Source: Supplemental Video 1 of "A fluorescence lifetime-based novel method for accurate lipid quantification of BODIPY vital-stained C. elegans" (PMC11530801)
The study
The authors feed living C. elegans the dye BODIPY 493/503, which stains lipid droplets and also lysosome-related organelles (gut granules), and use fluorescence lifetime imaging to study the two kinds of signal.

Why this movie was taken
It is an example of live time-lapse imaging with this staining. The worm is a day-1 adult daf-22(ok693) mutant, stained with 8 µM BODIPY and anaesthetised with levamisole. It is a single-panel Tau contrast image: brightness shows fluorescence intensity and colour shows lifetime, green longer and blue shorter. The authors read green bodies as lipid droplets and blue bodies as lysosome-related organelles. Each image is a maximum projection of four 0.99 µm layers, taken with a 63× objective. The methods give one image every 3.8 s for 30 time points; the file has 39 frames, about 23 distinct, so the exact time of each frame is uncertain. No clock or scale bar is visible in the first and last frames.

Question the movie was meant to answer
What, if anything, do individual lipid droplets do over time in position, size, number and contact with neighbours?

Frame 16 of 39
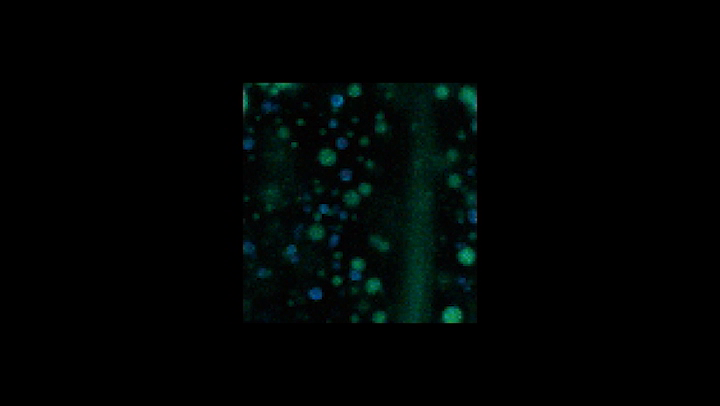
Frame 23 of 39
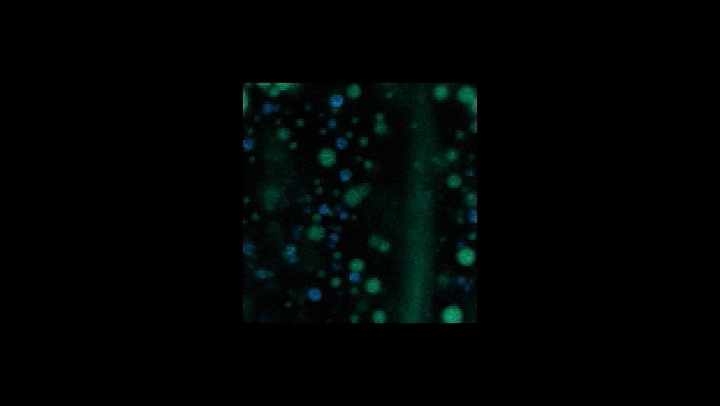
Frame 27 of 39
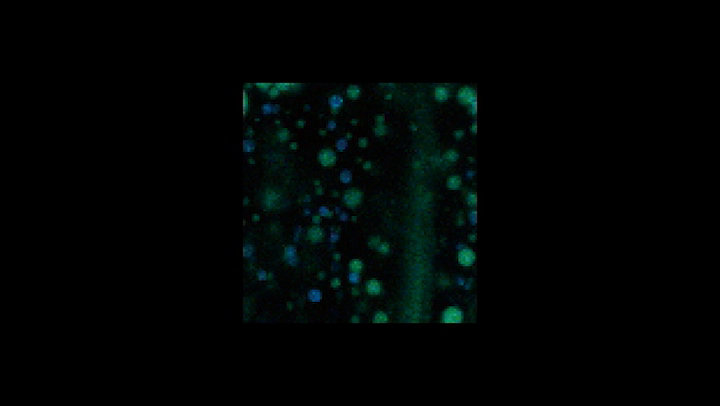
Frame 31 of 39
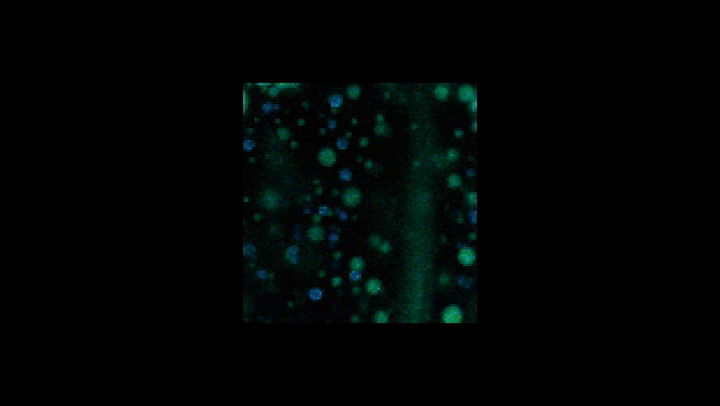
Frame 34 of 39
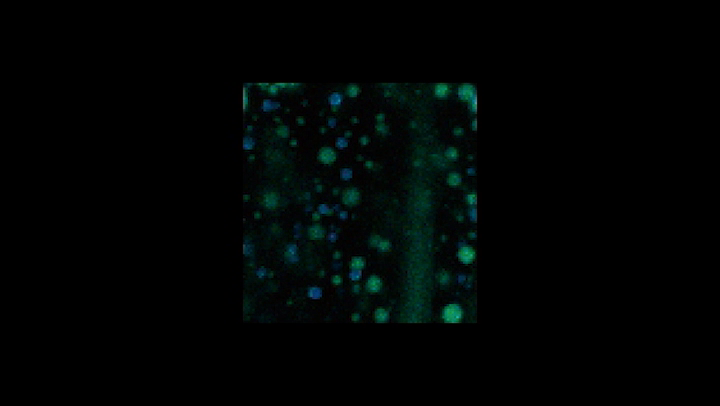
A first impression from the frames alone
Two touching droplets become one round droplet within about two imaging steps, probably by fusion. The frames show two separate spheres up to frame 19, a broad bridge in frames 20-22, one oval body in frame 24 and a nearly round body from frame 27 to the end. Frame 23 is striped, so it mixes two time points and is not a real intermediate. The notes estimate the product as 10-15% wider than the larger parent, near the roughly 15% expected if volume is conserved. Complete coalescence with rounding fits surface tension acting on joined oil cores. Slow lipid transfer through a narrow pore should instead shrink the small droplet gradually where it sits. That this is fusion is an inference, because one droplet sliding over the other in the thin projection is not excluded.

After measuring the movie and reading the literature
Two touching fat droplets appear to merge
In one worm, two touching fat droplets become a single slightly bigger body within about 8 seconds; the authors published this movie as droplet fusion, but the flattened images cannot fully rule out one droplet sliding over the other.

The test that would decide this, looking for the small droplet in the separate z-layers, cannot be run: only a flattened maximum projection was published. The tests that can be run do not separate fusion from overlap.

What is seen is one event. Of three touching green pairs followed, one becomes a single body. The file holds only about ten separate images, and frame 23 is a blend. The centre distance falls from 16.8 to 15.8 px, the pair looks bridged at 14.1 px in frames 20-22, and from frame 24 a single body persists to the end. Fig. 4C labels these steps 3.8 s apart, so the change takes at most about 8 s. The first reader's description is right.

Fusion remains the likeliest explanation, at about 62%. The change is abrupt and not reversed in five later images. The body is 9% wider than the large parent, against 13% predicted if volumes add, and the small droplet did not shrink beforehand. None of six stably fitted controls grew as much, but that filter was post hoc; among all twelve automatic controls one did, and the spread was large.

Several results count against it. Two overlaid disks with the old radii fit better than one disk in five of five images, though with more free parameters, and the fitted side flips, which suggests they partly describe a general ellipse. The body stays slightly elongated, 1.08-1.18, near the old pair axis, whereas a simulated fused sphere reaches at most 1.06; real control droplets reach 1.17. Simulation also shows that a hidden droplet 4-6 px off centre would widen the body by 5-12% without a visible patch, so I withdraw both of my earlier arguments against sliding. The centre moves only about half the expected distance and drifts back, the last radius is near the parent's, and summed brightness falls more than in controls. The bridge may be ordinary contact.

None of this is new. The supplement names the file as droplets fusing, Fig. 4C marks this pair, and the text reports it. Figs 1-3 show no time-lapse. The nearest independent paper, PMC4978895, recorded more than 20 fusions in drop-1 worms; PMC3009727 found that collapsed views can mislead about fusion. The second movie shows no merger by eye. Cause, mechanism and frequency are untested.

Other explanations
1) Small droplet slides over or under the large one and stays in the stack: about 28%. For: overlay fits better in 5 of 5 frames, elongation, and simulated offsets of 4-6 px give radius ratios 1.05-1.12 with no detectable bright patch. My earlier claims that overlap would not widen the body and would show a patch were wrong. Against: it must stay hidden within about 4 px for five images after being well separated for four; fitted side flips.
2) Small droplet leaves the stack: about 7%. For: local dimming; in frame 38 the large droplet alone fits as well as a free disk (44.6 against 44.4). Against: survivor wider in frames 25-31; no fading before loss (amplitude 82-85 through frame 17).
3) Slow transfer through a pore: about 3%. Against: no steady shrinkage of the small droplet.
4) Video blending: rejected as the cause; the single body persists in clean images. The bridge (frame 21) may be a before/after mixture within one stack (error 73.7) or ordinary contact (78.6); undecided.

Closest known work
PMC11530801 (opened): same event, same pair, same interpretation.
PMC4978895 (opened, passages): nearest independent result; two C. elegans droplets fuse in <30 s, n >20 events, drop-1 at 30 C, GFP::DGAT-2 surface label. Differs in mutant, size (>5 micrometres) and sampling.
PMC3009727 (opened, passages): mammalian cells; continuity in <10 s, then about 100 s core merging, volume conserved, low spontaneous fusion, and a finding that collapsed z views can suggest fusions not confirmed in single planes.
Left as new: nothing beyond a size measurement on one published event.

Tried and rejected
Correcting growth with two shrinking controls (gave 11-14%): withdrawn, because c3 grew 4% and the choice was selective. Bright-patch test for a hidden droplet: simulated patches (13-16) are below those of ordinary droplets (16-30), so it has no power. Summed brightness as mass: not conserved. Whole-field counts: too noisy, 57-63. Bridge as a real neck: undecided.

